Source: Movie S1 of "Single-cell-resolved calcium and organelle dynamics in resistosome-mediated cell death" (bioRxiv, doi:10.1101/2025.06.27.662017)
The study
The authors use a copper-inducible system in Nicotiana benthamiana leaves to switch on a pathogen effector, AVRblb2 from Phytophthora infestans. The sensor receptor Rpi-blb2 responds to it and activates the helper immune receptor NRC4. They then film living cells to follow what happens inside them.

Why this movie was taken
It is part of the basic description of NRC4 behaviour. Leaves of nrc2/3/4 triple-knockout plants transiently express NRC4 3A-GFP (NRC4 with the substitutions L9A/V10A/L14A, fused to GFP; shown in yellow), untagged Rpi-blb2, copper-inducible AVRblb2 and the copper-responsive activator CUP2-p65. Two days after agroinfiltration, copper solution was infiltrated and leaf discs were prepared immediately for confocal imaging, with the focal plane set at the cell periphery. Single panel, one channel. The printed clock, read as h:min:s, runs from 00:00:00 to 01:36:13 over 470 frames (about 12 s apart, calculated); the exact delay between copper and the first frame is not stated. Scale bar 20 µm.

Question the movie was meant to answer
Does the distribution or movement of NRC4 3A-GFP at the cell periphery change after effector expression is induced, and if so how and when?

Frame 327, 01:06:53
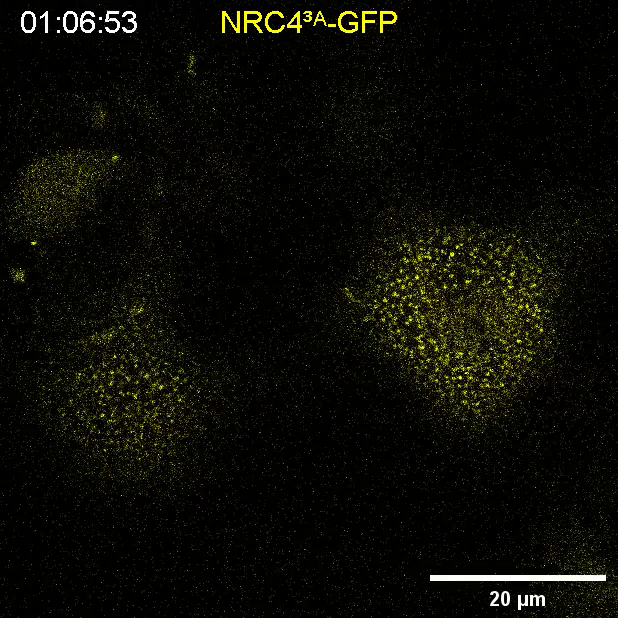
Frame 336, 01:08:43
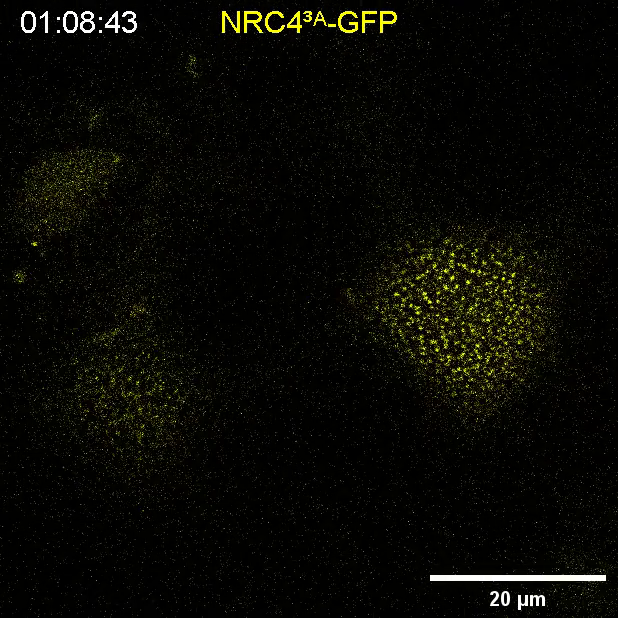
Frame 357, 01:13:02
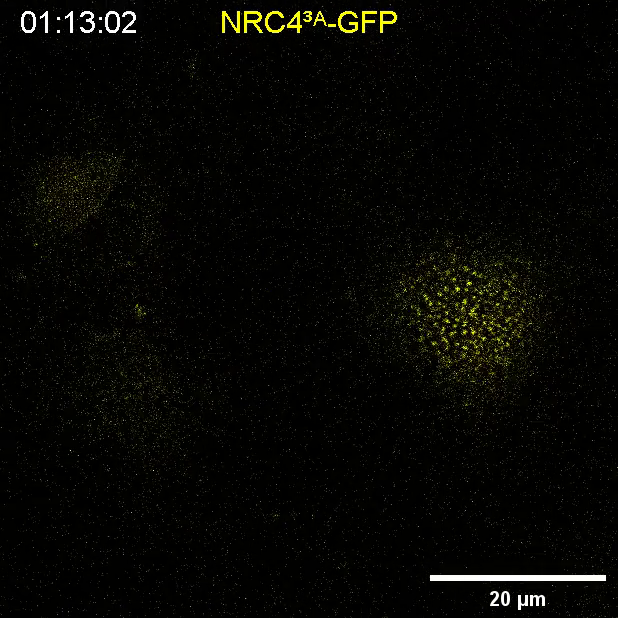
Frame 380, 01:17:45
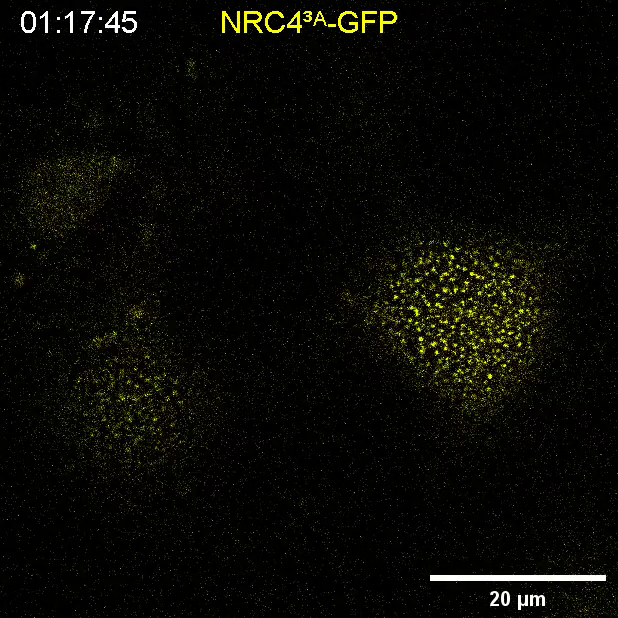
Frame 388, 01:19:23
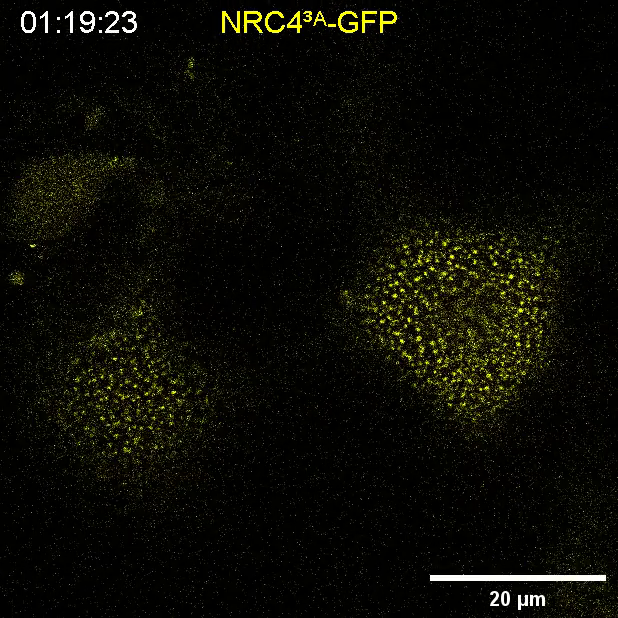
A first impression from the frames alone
NRC4 puncta look evenly spaced, more like a spaced array than randomly scattered clusters. Seen in frames: puncta of similar size fill the field about 0.8 µm apart with dark gaps, few large voids and few obvious pile-ups (frames 349, 376, 429, 470). The notes report spacing and immobility but do not ask whether the spacing is regular. Inference: each cluster may deplete receptor around it and suppress neighbours, or sites may be set by an underlying cortical lattice such as ER contacts, cytoskeleton or wall attachments. Optical resolution alone imposes some minimum distance, so regularity is unproven.

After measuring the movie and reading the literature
Immune receptor clusters spaced apart in one movie
In one of the two movies of this receptor variant that could be measured, its clusters in one leaf field are spaced more evenly than blurred random dots, without forming a lattice; the other movie does not show it, and the cause is untested.

First, what speaks against a general claim. Extra spacing is present in one of two measured NRC4 3A movies. The other, S2, shows none and has excess coarse-scale power, the opposite sign. Coarser pixels do not excuse this, because the main movie degraded to S2's sampling still shows the effect in coarse power, with 0 of 30 random simulations reaching it. S2 is sparser and dimmer, so the comparison is not perfect. The tests that would settle the cause, marker co-imaging and super-resolution of several 3A cells, cannot be run here.

What is seen in the main movie: registered averages resolve 267 puncta in frames 446-470, 0.67 µm apart and 0.36 µm wide. Most of the visual evenness is optical: Clark-Evans is 1.42 against 1.36 for matched blurred random points. A smaller excess remains. Coarse-scale power is below random in all six windows measured, by z -2.8 to -5.5, and in the lower patch, z -2.6. The windows share the same puncta, so this is one field, not six. Nearest-neighbour measures are weaker: clear in frames 415-440 and 446-470, marginal in 262-282 and 290-315, and in 380-396 three of 40 simulations reach the all-spot value. A dip and slight rebound surround bright puncta. No random variant tried reproduces the power; exclusion of 0.50-0.55 µm does. This is soft minimum spacing, not an array.

The spacing strengthens with time. Low early contrast does not account for that, since a 0.50 µm exclusion would have been detected. The fixed pattern first appears in averages of frames 161-180 and is absent before 160.

What is untested is the cause. Receptor depletion predicts that isolated puncta are brighter; this was not clearly above random. Loss of close neighbours gave p 0.003, 0.056 and 0.070, and lost puncta were dimmer, so detection may explain it. An unlabelled lattice remains open. Wild-type movies look clumped, filamentous or sparse by eye and were not measured.

The source figures showing this movie report images, one line profile and a kymograph; the text passages and Methods read contain no spatial analysis. The nearest papers opened report puncta and cluster widths, without spacing tests in the passages read. The result is a modest measured feature of one field.

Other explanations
1. Optics, detector or an unmodelled image-processing effect: explains most of the raw CE; about 15-20% for the rest. Noise neighbour correlation is positive (0.13, 0.20), against sharpening (inference). 2. Cortical lattice (ER, cytoskeleton, wall): about 25%; needs marker co-imaging of 3A, not available in this movie; marker movies opened have wild-type NRC4 and were not compared position by position. 3. Random nucleation with coalescence of close pairs: about 10-15%, not separable here. 4. Peculiarity of this dense, curved patch: cannot be excluded with one positive movie.

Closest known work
Nearest opened (passages): PMC10410763, NRC4 and NRG1.1 puncta at the plasma membrane, puncta quantified; no spacing statistics in the passages read. PMC6601011, plant membrane clusters whose size and mobility depend on wall and cytoskeleton; cluster widths given, LYK3 density cited, no spacing test in the passages read. Left as new: a spacing test of NRC4 3A puncta against blurred random points, in one field. Not opened: PMC9975940, PMC9975942 (NRC oligomerization), PMC5383397 (FLS2/BRI1 nanoclusters). The Duggan et al. NRC4 paper was not among the results; a spacing-by-depletion search gave nothing relevant.

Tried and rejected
Raw CE as evidence: matched random points also give 1.3-1.4. Template visible in the NRC4 channel: none before frame 160. Brightness v neighbour distance: not clearly above random. Preferential loss of close neighbours: 1 of 3 comparisons below p 0.05, confounded by dimness. Pixel size as the reason S2 fails: rejected for the power measure. Blur, gain, density, compression: low/mid stays above 2.1. Early low contrast hiding spacing: rejected. Could not be run: super-resolution, marker co-imaging of 3A, independent 3A cells at this density.

